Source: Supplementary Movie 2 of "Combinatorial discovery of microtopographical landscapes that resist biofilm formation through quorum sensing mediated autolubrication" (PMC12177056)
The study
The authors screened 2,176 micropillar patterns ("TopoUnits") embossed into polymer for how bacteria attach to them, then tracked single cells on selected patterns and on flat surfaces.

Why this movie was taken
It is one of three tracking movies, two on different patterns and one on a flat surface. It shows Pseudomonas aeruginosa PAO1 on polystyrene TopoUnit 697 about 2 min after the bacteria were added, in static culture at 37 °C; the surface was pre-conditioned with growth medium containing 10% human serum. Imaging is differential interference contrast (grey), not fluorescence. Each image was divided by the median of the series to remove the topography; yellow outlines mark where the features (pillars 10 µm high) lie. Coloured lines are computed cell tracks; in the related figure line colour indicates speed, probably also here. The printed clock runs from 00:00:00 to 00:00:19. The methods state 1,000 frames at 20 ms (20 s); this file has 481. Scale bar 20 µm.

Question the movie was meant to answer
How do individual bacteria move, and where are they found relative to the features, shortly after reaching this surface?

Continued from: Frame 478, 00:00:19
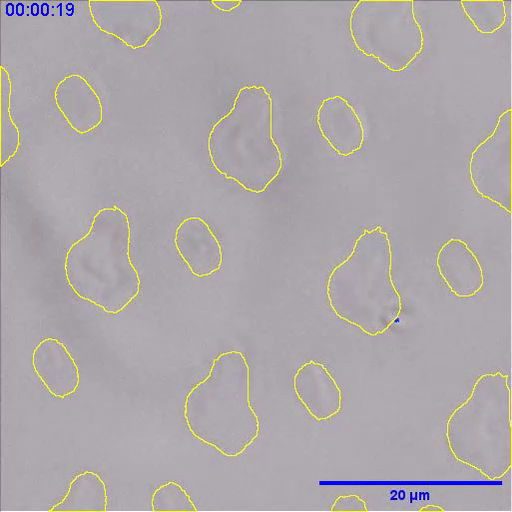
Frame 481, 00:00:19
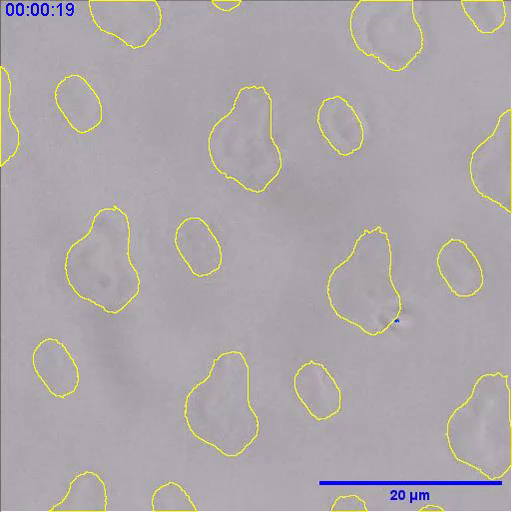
Two deeply defocused bacteria keep moving in parallel, neither captured. The one from the field's edge passes the neighbouring large pillar: over roughly 0.12 s its diffuse band shifts about 3-5 µm, from the outer lane to below the pillar's broad end. The one that crossed the upper large pillar emerges past its broad end and advances about 5-6 µm toward the held cell's pillar. Both run along the shared diagonal at some 25-50 µm/s, which swimming could produce but a common current would explain more simply; the changing shapes keep these speeds rough. As the edge band passes, the streak inside its pillar fades to a small dark spot nearer the same end, again favouring refracted light over a cell on the pillar.

The wall-associated cell stays at its contact point, its bright lobe recovering slightly, so it is probably still rocking at a local anchor. The movie thus ends with one cell retained at a pillar wall for about 19 s while the other visible cells pass or leave. That shows long contact is possible there, but not irreversible adhesion or a population-wide preference for walls.

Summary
PAO1 swims with a polar flagellum, and near a surface it may pass, pause reversibly or become held. Over 19 s, one cell stayed at the lower flank of a large pillar throughout. It slid about 1.2 µm along the flank, mostly between about 3 and 10 s, then stayed within a few tenths of a micrometre while its contrast roughly halved and flickered less.

Other cells came and went. One moved past two oval pillars at a steady 20 µm/s (3-5 s). Another jiggled beside the large pillar at the field's edge for about 3.5 s, then swam off at 50-60 µm/s (by 7.5 s). A third rounded a pillar at about 40 µm/s (9-11 s), and a fourth ran down a lane at about 45 µm/s (15 s). Slower, defocused cells crossed pillar footprints at 5-8 µm/s (7-14 s), and much broader shading swept the field repeatedly at roughly 20-55 µm/s, nearly always along one diagonal. No division, clustering or biofilm appeared.

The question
The movie answers this partly. Bacteria either pass quickly through the lanes and around pillars, usually leaving focus or the field within a second or two, or linger. Lingering was seen at a pillar flank (0-19 s) and 1-2 µm outside another pillar (4-7.5 s). Some cells appeared within pillar outlines, probably above the tops, but refraction makes this uncertain. One long-held cell cannot establish a preference for walls. Median division hides motionless cells and weakens a cell near its commonest pose, depth is unresolved, and the flat surface was filmed separately. Irreversible attachment cannot be judged.

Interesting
Nearly all out-of-focus motion shares one heading, whatever its speed. A current over the surface, faster higher up, would explain this and would mean the slow halos are carried, not swimming. The arcing cell moved against that heading, so it swam. In the authors' flat-surface movie a slow ring drifts in much the same direction at about 6 µm/s. I am confident of the shared heading, less so of the current. Add passive beads or a non-flagellated strain and track in three dimensions.

The held cell's slide, about 0.2 µm/s, then stopped. That is well above average twitching speeds measured on polymers (5-13 nm/s; PMC8291582), so a slipping anchor, a tilting rod or a brief pull are all open. The other lingering cell moved differently at the same time, which argues against stage drift. Compare wild type, *pilA* and flagellar mutants with fixed fiducials.

The second lingering cell was small and round and wobbled, as pole-attached cells do (PMC6759568), and left within a tenth of a second at full swimming speed. I am confident it left, unsure it was attached. Label the flagellum and pili, and compare dwell times with and without serum.

